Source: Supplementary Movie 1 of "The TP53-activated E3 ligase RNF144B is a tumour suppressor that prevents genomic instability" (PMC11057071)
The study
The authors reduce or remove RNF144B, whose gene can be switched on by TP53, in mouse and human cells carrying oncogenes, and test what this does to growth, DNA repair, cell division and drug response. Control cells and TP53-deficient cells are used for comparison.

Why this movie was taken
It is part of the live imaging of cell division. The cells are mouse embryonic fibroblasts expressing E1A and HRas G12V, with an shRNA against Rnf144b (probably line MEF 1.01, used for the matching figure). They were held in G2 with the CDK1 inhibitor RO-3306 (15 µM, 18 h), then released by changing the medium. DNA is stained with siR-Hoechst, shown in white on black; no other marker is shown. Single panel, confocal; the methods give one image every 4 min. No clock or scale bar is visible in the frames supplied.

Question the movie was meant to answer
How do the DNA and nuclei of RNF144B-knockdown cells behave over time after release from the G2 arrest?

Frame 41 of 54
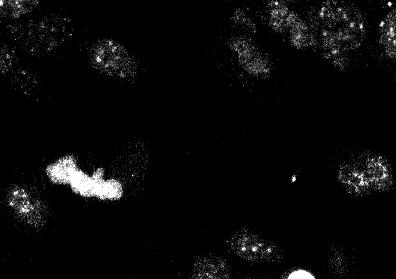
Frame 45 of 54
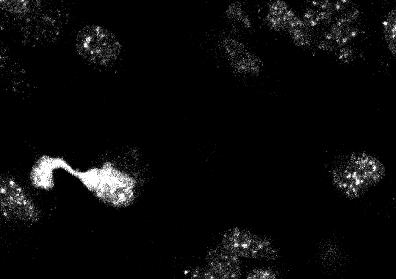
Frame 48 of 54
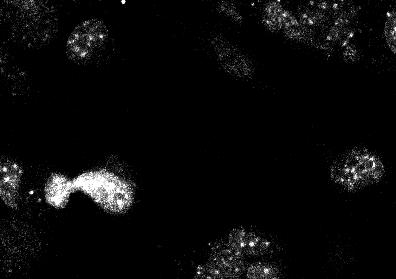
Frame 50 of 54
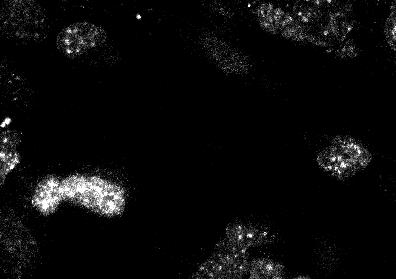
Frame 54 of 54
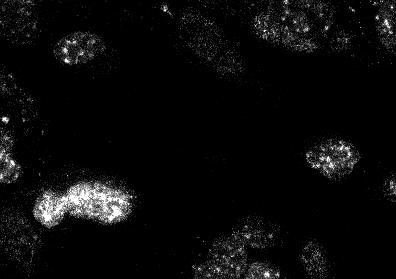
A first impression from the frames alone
A stretched DNA bridge reverses: it shortens, thickens into a neck, and leaves a bilobed nucleus. Seen: a thin continuous strand joins two unequal lobes at frames 44-47, becomes a broad neck at frame 48, and persists with a constriction to frame 54 without a visible break. Known: chromatin trapped at the furrow can delay abscission or cause furrow regression, and siR-Hoechst with light can itself cause heavy bridges. Inference: regression or chromatin recoil followed by envelope assembly around one mass may fix the dumbbell shape. It is a direct visual route from bridged anaphase to a misshapen, near-doubled nucleus. Only one cell shows it clearly.

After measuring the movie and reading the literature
Bridged daughter nuclei pull back into one
In one of eight filmed cell divisions the two DNA masses stayed tied by a strand that thinned for about 20 minutes, then shortened and thickened until one waisted DNA mass remained, an outcome the authors' own caption for this movie already describes as cells merging again.

What cannot be tested comes first. Nothing in these movies marks membrane, midbody, lamina or spindle; there is no z-stack, no control movie and no dye-free live arm. So the event can be confirmed, but not its mechanism or cause.

The event is real, in 1 of 8 mitoses viewed (1 of 3 here). From frame 41 the DNA of the brightest cell is drawn into two unequal masses. The neck narrows from 19 to 4.2 pixels at frame 46 while the lobe centres move from 31 to 64 pixels apart. Then it reverses: 4.6 pixels at frame 47, 12.2 at 48, about 17-21 from 49 on, with lobes back at 41-47 pixels. The curve holds at five thresholds and a column scan finds no gap. Total signal dips about 11% at frame 47 and recovers, so a turn in depth is unlikely but not excluded. One waisted DNA mass remains.

Failed cytokinesis around bridged chromatin is the likeliest reading (about 0.65); recoil of the chromatin is the main rival. Before stretching, the plate turns about 65° (50°, 20°, 165°) and lengthens along its own axis, at every threshold, with no parallel sister plates seen. The furrow may have pinched an undivided plate, though 4-min sampling could hide a short anaphase.

The cause stays open, and evidence points both ways. This cell had the strongest dye signal of the three mitoses here, and siR-DNA with light is reported to cause severe bridges. But in Movies 3 and 5 the bridging cells are no brighter than neighbours, and a dim cell at the right edge of this movie also shows a thin strand. Pooled aberrant mitoses rise with knockdown, yet TP53-knockdown cells also bridge and partly re-merge. The full reversal appears in 0 of 4 other movies, and partial re-merging in 2 of 4.

The finding is already in print: the caption of this movie says division is incomplete because of DNA bridges and that 'cells merge again after telophase'. Outside the source, PMC3343085 filmed bridge-induced furrow regression with a histone marker, ending in binucleate cells hours later. What is left is the time course and the single bilobed outcome in one saturated cell: a lead for membrane, lamin and spindle markers with a dye-free arm, and no more.

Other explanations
(1) Elastic or cytoskeletal recoil of chromatin with the canal still present: 0.2. For: fast step, neck 4.6 to 12.2 px in one frame (f47-48). Against: the neck refills to about 20 px. Needs a membrane marker; not excluded.
(2) Two nuclei overlapping in projection or turning in z: 0.1. For: total signal dips about 11% at f47. Against: no gap in any frame, signal recovers. Needs a z-stack.
(3) Furrow cutting an unsegregated, mis-set or multipolar plate rather than two sister sets: about 0.3, compatible with the lead. For: at all six thresholds from 40 to 220 the plate axis goes from about 50° (f38) through 20° (f39) to 165° (f40), a turn of about 65°, then lengthens along that axis; lobes 2:1; no two parallel plates seen. Against: 4-min sampling, saturation and a turn in depth could hide a brief anaphase. Needs spindle and kinetochore markers.
(4) Saturation, bleaching or display artefact: 0.03. The neck curve survives every threshold tried.
(1), (2) and (4) compete with the lead and, with it, sum to about 1; (3) is a version of how it starts.

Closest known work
PMC11057071 (opened, passages): the source; same outcome named in the movie caption.
PMC3343085 (opened, passages), nearest outside paper: H2B-GFP imaging; unbroken chromatin bridges cause furrow regression and binucleate cells 4.6-12 h after anaphase onset (3 cells). Same route; differs in ending with two nuclei, being slower, and using no dye.
PMC10509460 (opened, passages): siR-DNA plus light gives severe bridges that obstruct segregation and cytokinesis in four human lines. Same dye and similar bridge; the passages read do not describe re-merging.
PMC4718638 (opened, passages): bridges can outlast mitosis or cause furrow regression.
PMC4686863, PMC5962532, PMC12528419: abstracts only.
Left as new: only the time course and the single bilobed outcome, in one cell.

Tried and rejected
Frame splicing: all inter-frame differences non-zero. Threshold artefact: rejected. Break followed by overlap: no gap seen. First segmentation failed on a script error, redone. Dye load as a predictor of bridging: fits the three main-movie mitoses, fails in Movies 3 and 5. Second example, right edge of main movie: thin strand f24-28, bodies touching f29-34; not counted, because components are cut by the frame edge, nuclei overlap, and two bodies are separate again at f37. Movie 3: strand thins, daughters stay apart; Movie 4: daughters draw closer but stay two nuclei.

